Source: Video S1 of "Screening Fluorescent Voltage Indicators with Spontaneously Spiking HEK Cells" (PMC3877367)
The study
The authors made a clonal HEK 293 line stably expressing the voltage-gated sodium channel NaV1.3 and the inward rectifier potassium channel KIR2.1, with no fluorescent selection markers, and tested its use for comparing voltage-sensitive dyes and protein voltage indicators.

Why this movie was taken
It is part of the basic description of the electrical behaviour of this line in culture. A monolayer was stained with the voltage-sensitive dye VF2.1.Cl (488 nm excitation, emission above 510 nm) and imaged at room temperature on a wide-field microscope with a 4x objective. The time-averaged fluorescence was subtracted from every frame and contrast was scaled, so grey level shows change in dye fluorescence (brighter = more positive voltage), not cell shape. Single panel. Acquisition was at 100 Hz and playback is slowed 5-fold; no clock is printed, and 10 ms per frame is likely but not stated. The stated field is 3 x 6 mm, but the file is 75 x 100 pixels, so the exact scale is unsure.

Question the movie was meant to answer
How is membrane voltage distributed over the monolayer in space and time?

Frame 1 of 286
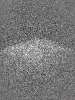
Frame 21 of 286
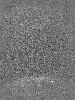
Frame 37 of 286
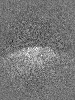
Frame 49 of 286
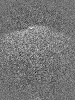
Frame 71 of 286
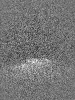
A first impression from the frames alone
Regular one-way wave train from an unseen source, with a resting gap in every cycle. Seen in frames: one wave is already crossing at frame 1, and seven more enter from the same edge every 40-41 frames (about 0.4 s at the assumed 10 ms per frame), with no skipped wave or change of direction. Earlier notes found that cells are almost fully repolarized by about 0.25 s, so they rest for roughly 0.15 s before the next front. Established knowledge: KIR2.1 alone stabilizes rest and NaV1.3 alone is not a classical pacemaker, so neither channel explains a 0.4 s rhythm. Inference: a re-entrant loop outside the field, with an excitable gap, is the likelier source. The companion Video S2 spiral, cited in the summary as turning every 38-39 frames, supports this. A depolarized or damaged pacing patch remains possible.

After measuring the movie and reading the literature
Clock-like voltage waves from a source off-screen
In one movie, a sheet of engineered excitable cells is crossed by eight near-identical voltage waves about 0.4 seconds apart, probably sent out by a rotating spiral outside the picture, as the paper itself says for these cells.

What cannot be tested comes first: the source of these waves is never in view, and nobody cut the sheet or gave an early stimulus. A spiral source and an excitable gap are therefore inferences for this one movie.

The rhythm itself is real. Eight of eight waves travel upward, one already crossing at frame 1 and seven entering later, without a skip or reversal. The mean interval is 40.4-40.5 frames at 18 of 18 rows and changes by about 0.1 frame between halves. Frames are not repeated and saturation is negligible. Figure 2D supports about 0.40 s per cycle, read by eye.

The quiet interval is real but depends on the threshold. In seven of seven zones fluorescence stays below 10% of its amplitude for 12.5-15.5 frames, but below 5% for only 6.5-12.5, and it is still falling slightly before the next wave. Low voltage does not prove that sodium channels have recovered.

A spiral outside the field is the best explanation, at about 75%. In S2 phase turns once around the core at four of four radii and activity runs outward along eight of eight rays; in S1 winding is zero. In S4 a spiral and a plane-like front share one period at 120 of 120 sites.

Several measurements do not help this reading. S4's period is 21% longer than S1's, so S2's near match proves little. S1 fronts are almost symmetric, while S2 fronts tilt one way in four of four directions, most near the core; a close spiral is less likely, though camera orientation matters. S1 fronts become more curved as they travel, whereas S2 fronts flatten away from the core in three of four directions, so curvature cannot locate the source. Inferred speed, about 1.1-1.2 cm/s, is below the paper's typical 2 cm/s.

The main rival, at about 20%, is a depolarized patch. Such patches emit periodic waves in cardiac sheets, and sparse cultures of this line fire irregularly. Single-cell oscillation is unlikely according to the paper and a later S-HEK study.

The explanation is not new. The nearest paper is the source itself (PMC3877367), which says the waves emanate from spirals and that spirals explain beating without pacemaker cells; Figures 2-4 show the spikes, wave, spiral and rest. What remains is a measured period for S1 and a caution: this movie alone cannot tell a spiral from a focus.

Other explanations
1. Depolarized, damaged or oscillating focal patch outside the field, about 20%. For: gives the same regular train; symmetric S1 fronts fit it at least as well; depolarized regions emit periodic waves in cardiac monolayers (PMC6130777); sparse cultures in Fig 3A fire irregularly many seconds apart, which a stable spiral does not readily explain. Against: no focus was noticed in S2 or S4, and the paper attributes periodic beating to spirals. S1 alone does not decide.
2. Each cell oscillates by itself and the wave is a phase gradient, about 3%. Against: the paper says spontaneous spiking is seen only in coupled monolayers, and a later S-HEK study argues against single-cell oscillation. Not tested in S1.
3. External pacing, about 1%. Against: described as spontaneous.
4. Playback loop, duplicated frames or periodic lighting, under 1%. Against: noise never repeats and the signal travels rather than flashing everywhere.

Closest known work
Nearest: PMC3877367 (source, opened): same cells and movie, same spiral explanation without pacemaker. Left as new: only the measured period, regularity and near-rest interval of S1.
PMC13710161 (opened by keyword): S-HEK monolayers; spontaneous multiple action potentials attributed to repeated propagating waves such as spirals rather than single-cell oscillation. Differs: pharmacology and electroporation; what starts the waves is left open.
PMC6130777 (opened by keyword): depolarized areas of cardiac monolayers emit periodic waves; supports the rival, in other cells with optogenetic depolarization.
PMC3564921 (opened by keyword): fibroblasts made excitable with Kir2.1, NaV1.5 and Cx43; re-entry in mixed monolayers; different cells and question.

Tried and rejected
Source by curvature: the point-source fit put it about 21 px below the frame, but S1 fronts become more curved with travel, whereas the S2 control becomes flatter away from its core in 3 of 4 directions. Position rejected.
S1/S2 period match as proof: rejected, S4 differs by 21%.
S3 frame for frame: rejected; its legend says it shows the S2 core, yet it takes 59.4 frames per turn against 38.6, so frame rate or state differs.
Rhythm drift between halves or regions of S1: none found.
Hidden spiral inside S1: winding zero, against one full turn in S2.

